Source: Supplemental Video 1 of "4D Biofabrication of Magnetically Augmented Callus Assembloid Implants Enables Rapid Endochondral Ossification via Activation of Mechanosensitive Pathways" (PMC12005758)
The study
The authors grow small cartilage-forming microtissues (about 250 cells each) from human periosteum-derived cells, load them with iron oxide magnetic nanoparticles on about day 7 of chondrogenic differentiation, and use static magnets to handle them as building blocks for bone implants. They also build a particle-based computer model of how loaded microtissues behave in the field.

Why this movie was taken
It is a stereoscope recording of the experiment, made for comparison with the model. Microtissues loaded with nanoparticles are in a non-adherent well of a 24-well plate placed on a magnetic plate; each well sits over a cylindrical neodymium magnet 5 mm in diameter (about 0.4 T at the well bottom). Single greyscale view with no fluorescent marker; a mouse cursor appears in the first frame. The iron dose (the paper uses 30 and 60 µg Fe per ml) is not given for this file, nor are frame interval, playback speed or scale bar.

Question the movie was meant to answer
How do nanoparticle-loaded microtissues behave over time in a well placed above the magnet?

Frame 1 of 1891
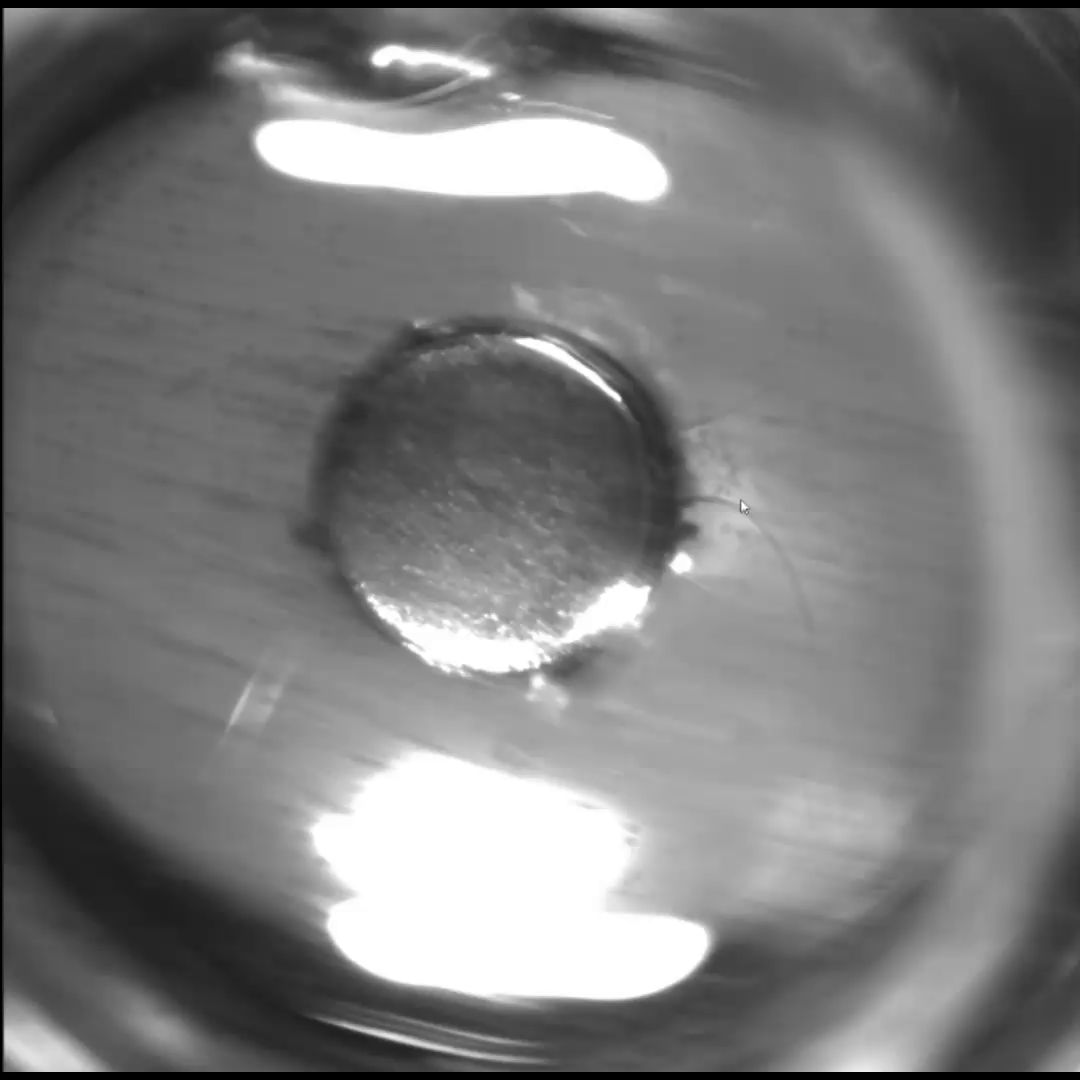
Each microtissue in this system is a ball of about 250 human periosteum-derived cells, held together by cell-cell adhesion and by the cartilage-like matrix the cells begin to secrete as they differentiate into chondrocytes. Iron oxide nanoparticles added around day 7 are probably endocytosed and stored in endolysosomes, mostly in the outer cells, though some may stay on the surface or in the matrix. The cells do not move the tissue: on a non-adherent floor they have nothing to crawl on. Instead, the field magnetises their iron cargo, and the field gradient pulls the whole tissue toward the magnet against fluid drag and floor friction. Magnetised tissues should also act on each other as dipoles, attracting end to end and repelling side by side. The experiment asks where these forces gather the tissues, how fast, and whether they pack closely enough for later fusion.

The tissues are probably already in the well but not yet gathered. Many faint, dark, parallel streaks cross the floor around the 5 mm magnet, most clearly on one side; they run in the same direction as the smeared scratch on the floor, so the plate is being moved under the camera. Tissues of this kind are kept below about 150 µm (PMC6974953), so each would be a speck drawn out by that motion. Tissue over the magnet cannot be told from streaked metal. The dark knobs on the magnet's rim are already present, before any sheet has formed.

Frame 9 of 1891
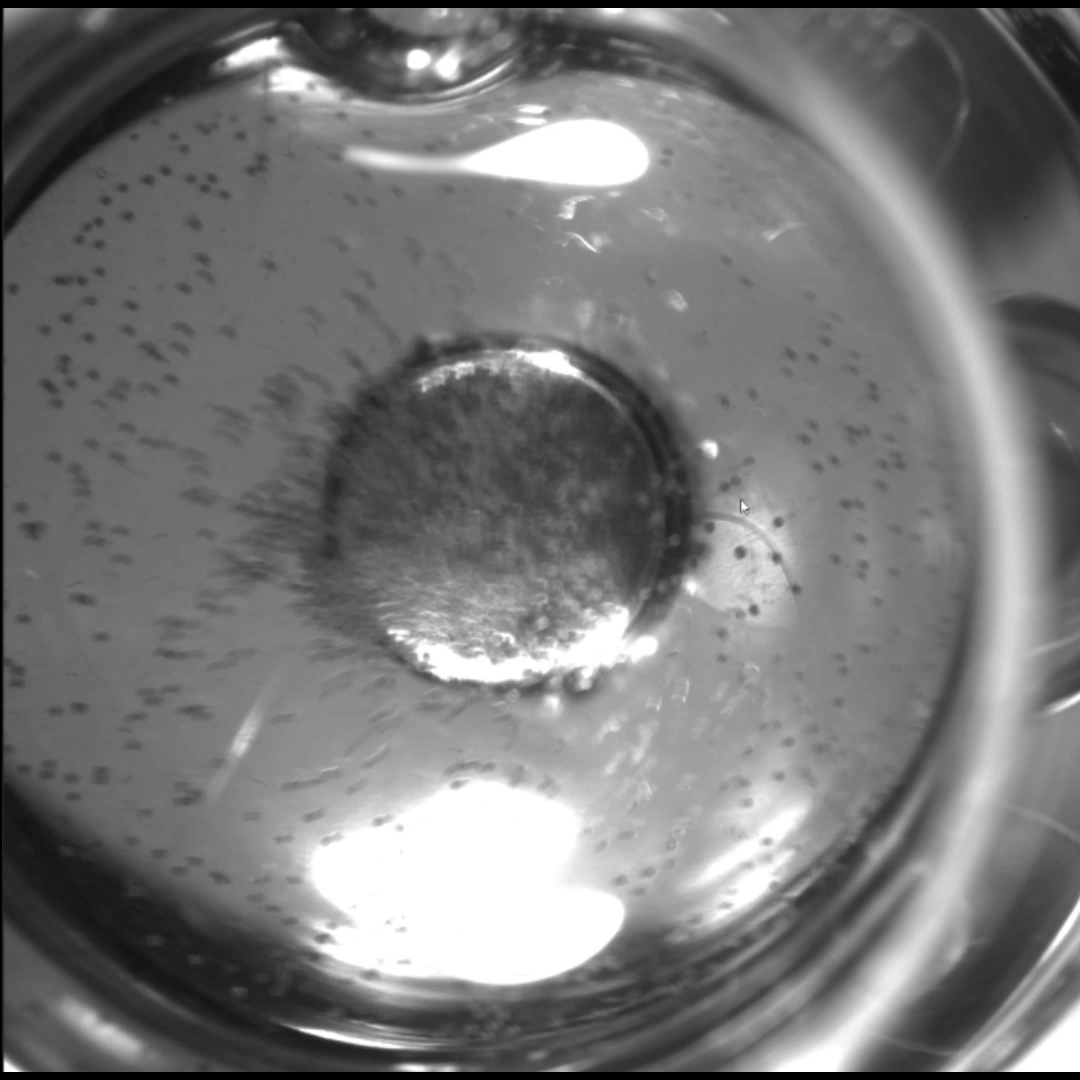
The microtissues now respond to the magnet, and those closest to it respond most strongly. They appear as hundreds of separate dark specks, roughly 150 µm wide against the 5 mm magnet, which fits intact 250-cell aggregates. Near the magnet, mainly on the more crowded side, the tissues are drawn out into streaks that point at its rim, and the crowd there has tightened toward the edge. Farther out, and on the opposite side, most stay compact and scattered. The streaks are probably fast movement during exposure rather than standing chains.

This pattern fits iron-loaded tissues pulled by a field gradient that falls steeply with distance, so outer tissues move much more slowly against drag and floor friction. The uneven crowd probably reflects how the tissues were dispensed or swirled. Tissues over the magnet itself are hard to count against dark metal.

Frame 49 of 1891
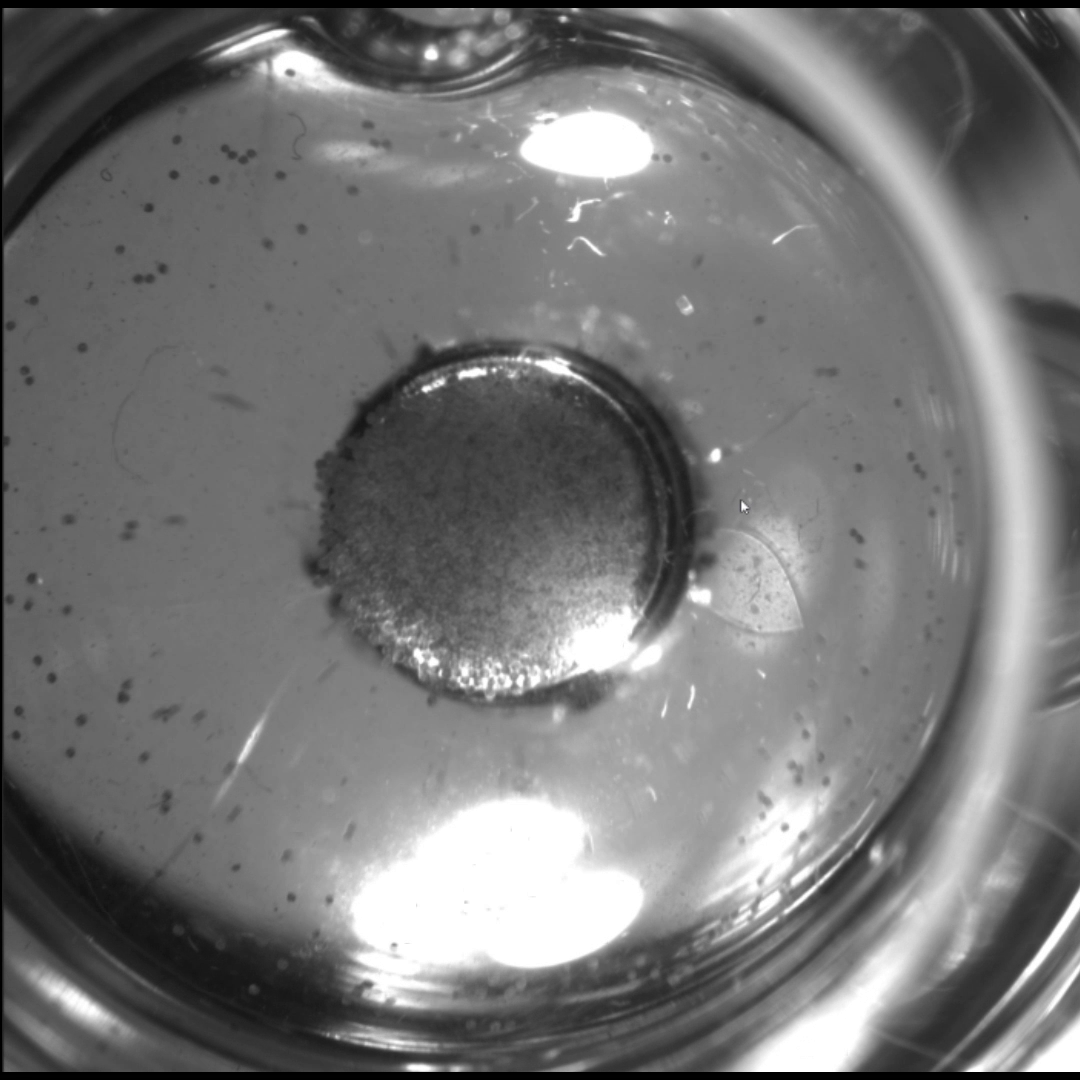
Most loaded microtissues have now been captured, and those over the magnet have settled into an even, granular sheet with individual beads visible along its lit edge. Capture was fastest at first: the crowd beside the magnet was gone by about frame 17, and the tissues still visible on the clear floor halved in roughly 20 frames, then arrived a few at a time as radial streaks. Those left near the well wall are still compact, some paired, which fits a pull that weakens steeply with distance; lower iron loads or floor friction may also hold some back.

Single beads and pairs jut outward at the rim, where the field gradient should be strong and dipole attraction could stack tissues along tilted field lines. The darkest knob there and the dark clump on the lit side are different: both sat on the magnet before any tissue gathered, so they are probably material fixed to it. The beads stay distinct, so the gathering looks like magnetic packing rather than fusion, which took about a day for two older modules made from the same cell type (PMC6974953).

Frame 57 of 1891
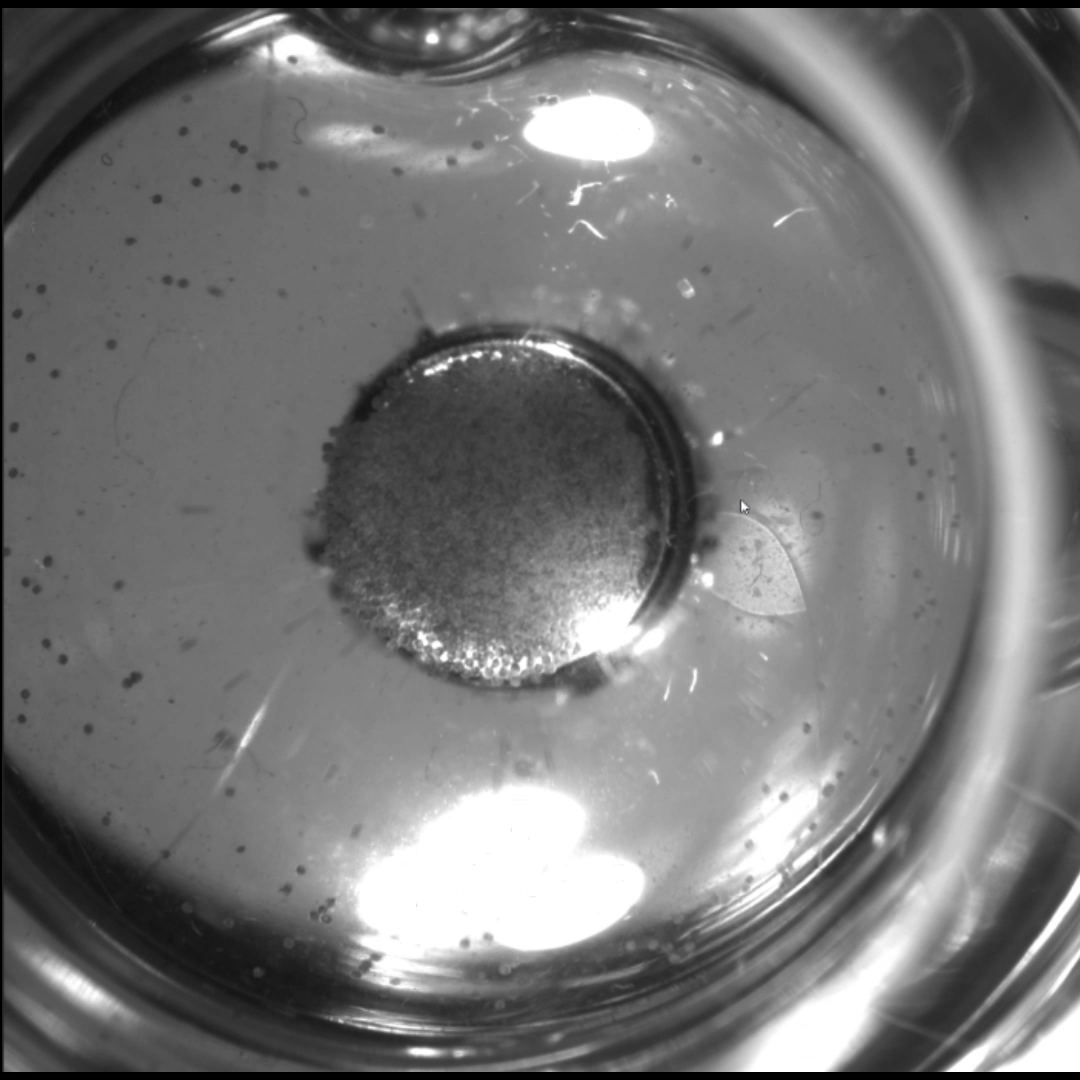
The outer microtissues are still falling in toward the magnet, slowly at first and then faster as the gradient steepens. After allowing for a small shift of the whole plate, many compact tissues on the more crowded side are nearer the magnet, the clearest by roughly 0.3–0.5 mm judged against its 5 mm width. Those hugging the wall have moved less. Tissues roughly halfway in appear as radial streaks, so they are travelling far enough during one exposure to blur. The intermediate zone therefore stays sparse, because tissues cross it quickly.

Several outer pairs seem to travel together without rounding into one body. Cell adhesion or sticky matrix probably holds them, since dipoles side by side in a vertical field would repel.

The captured sheet barely changes, and its lit edge still shows separate, closely fitted beads in a honeycomb-like pattern. A few beads sit proud of its free edge, so arrivals are probably adding to the rim, but too few come in for visible growth, and nothing suggests fusion yet.

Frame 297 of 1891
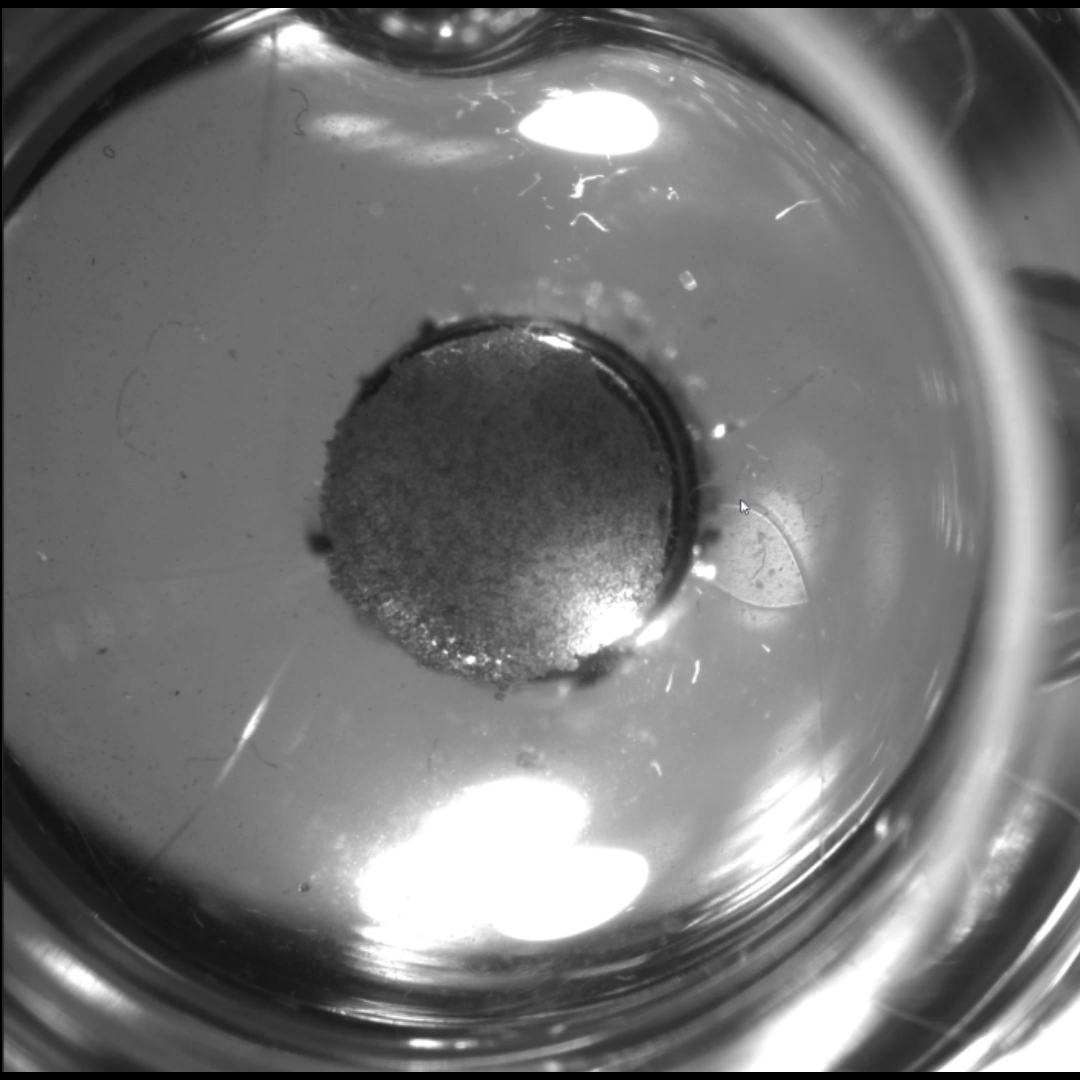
Nearly all of the loaded microtissues have now been captured, including those that started against the well wall. The tissues visible on the clear floor fell to about a tenth of their early number by frame 137, and almost none remained by frame 177. At most an isolated speck remains out there now, so nearly every tissue carries enough iron to overcome floor friction. This weakens my earlier idea that low iron or friction was holding some back; most were simply starting where the pull is weak.

The late arrivals lodged mainly at the rim. Beads now cover much of the bright, honeycombed edge, leaving only small glints. They probably filled gaps or climbed onto neighbours, though one view cannot show layering. Beads that stuck out singly around frames 57–177 have since tucked in, so the free edge is smoother, by about a quarter between frames 177 and 297, while the sheet's radius holds within about 1%. A two-bead stub still projects from the lit edge, perhaps held by dipole attraction along tilted field lines.

After about frame 217 the assembly changes little. The smoothing probably reflects beads slipping into gaps under magnetic pull; contraction and loss of bead boundaries, the signs of fusion, are absent.

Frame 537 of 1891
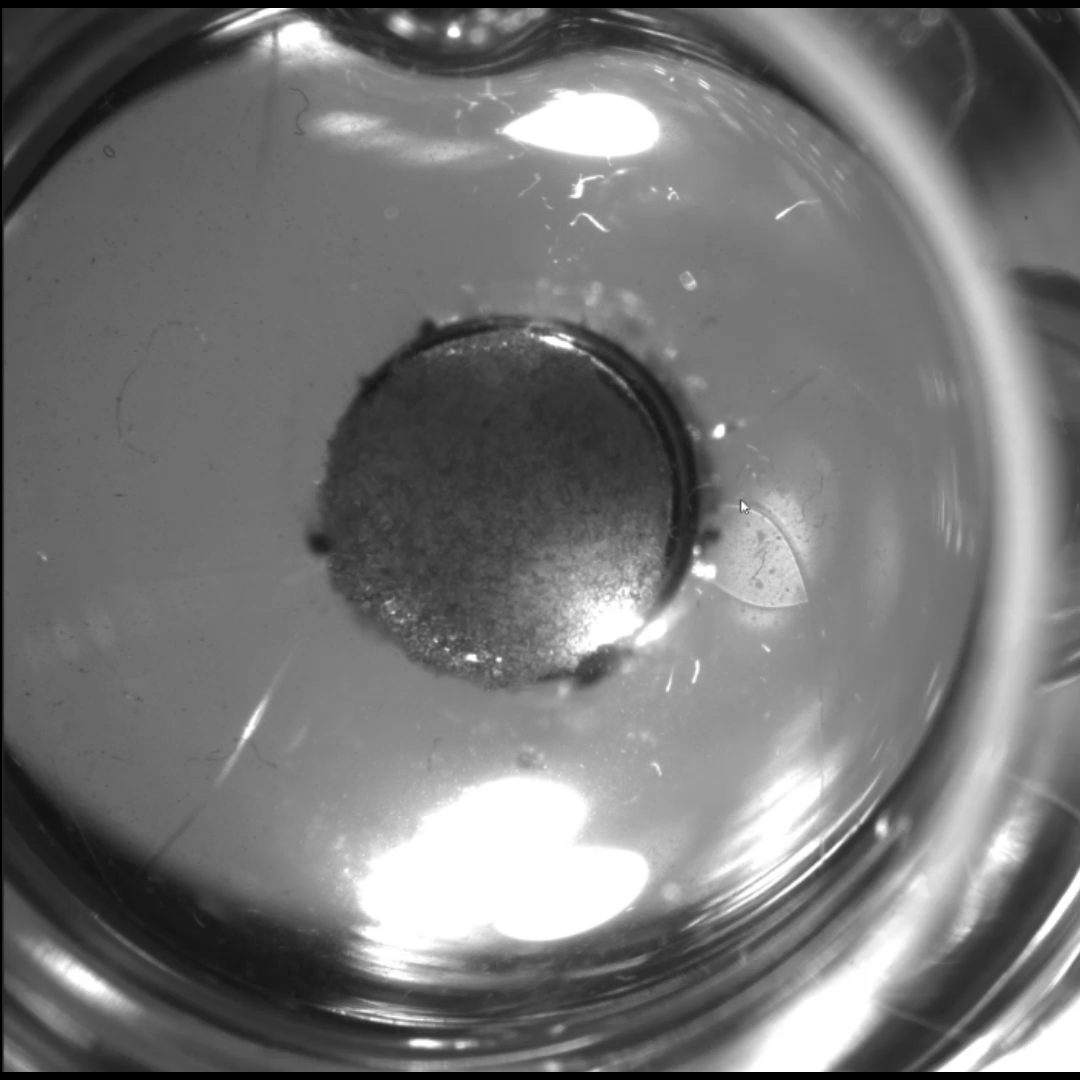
The loaded microtissues are now close to mechanical rest. Magnetic pull holds the sheet over the magnet, while contact between beads and with the floor stops it tightening further. Its radius changes by less than about 1%, and its granular texture and honeycombed lit edge barely change. The dark knob and clump at the rim also keep their places, but they were there before any tissue gathered, so they are probably fixed to the magnet and say nothing about trapping.

The only clear rearrangement is small: the two-bead stub that jutted from the lit edge sinks back soon after frame 297 and has probably settled against its neighbours. The floor beyond the rim stays empty apart from a few tiny specks that do not keep their places, more likely drifting debris than tissues, so the supply is essentially exhausted.

Tissue fusion should shrink and round the sheet and erase the bead boundaries. None of this is visible, so the assembly still looks held by magnetism, although early cell adhesion between touching beads could not be seen at this scale.

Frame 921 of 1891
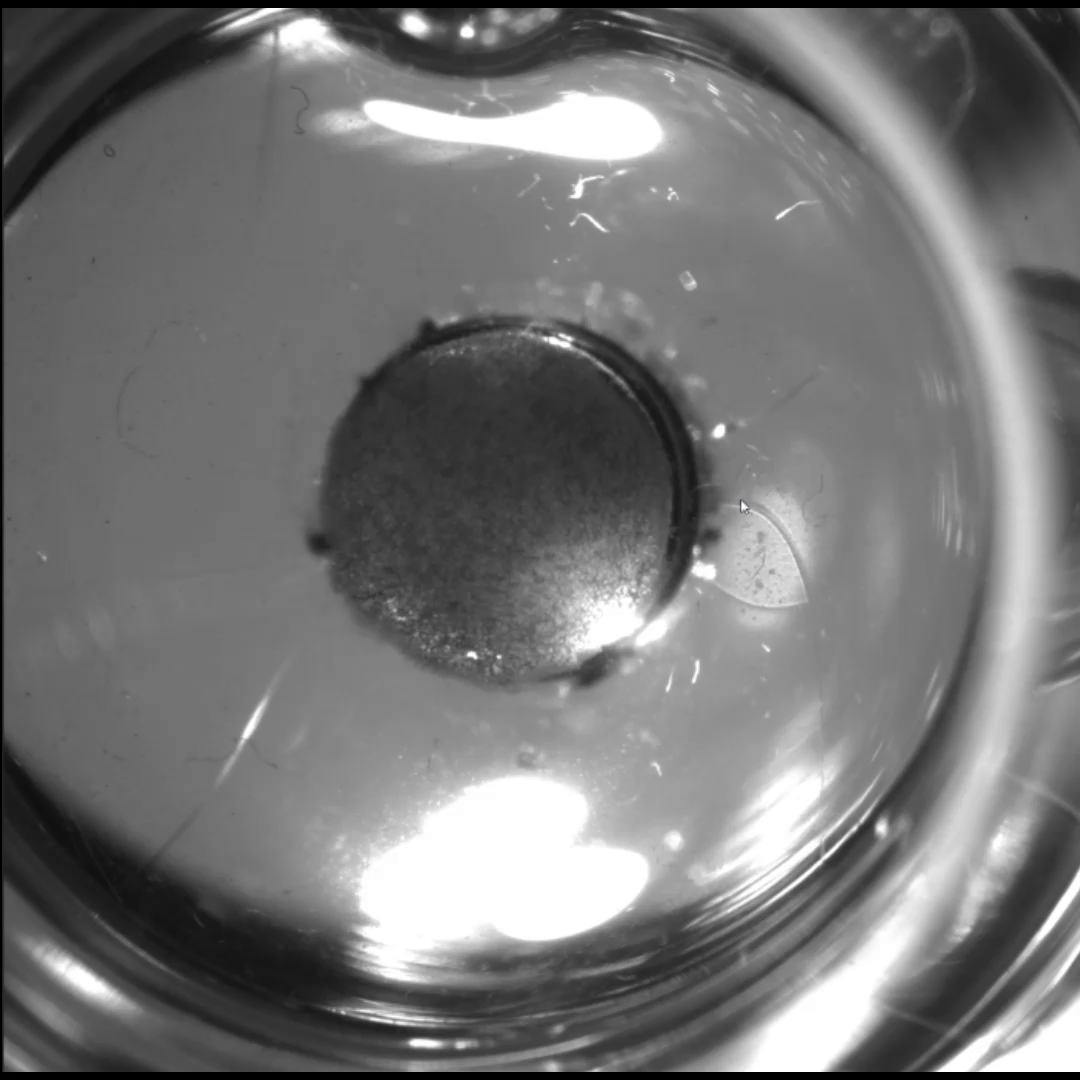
The captured microtissues are still held over the magnet, with only a trace of further settling. The sheet's free radius is unchanged and its outline hardly smoother, and no new tissues arrive. The beads along the lit edge have crept inward by only about 0.03 mm, a fraction of one bead, while the magnet's rim and the floor marks stay put.

Small bead rearrangements under steady magnetic load would probably explain this: tissues slip into gaps and soft, cell-rich beads flatten against each other. Early adhesion between neighbouring cells could also draw them together, but grains persist in the lit region and the sheet has not contracted overall, so fusion is not shown. The central sheet looks slightly darker and less coarsely grained, but the dark knob fixed to the magnet loses sharpness to a similar degree, so the lost grain is probably optical rather than a change in the tissue. A surface glare that drifts over the same period suggests the liquid surface is changing.

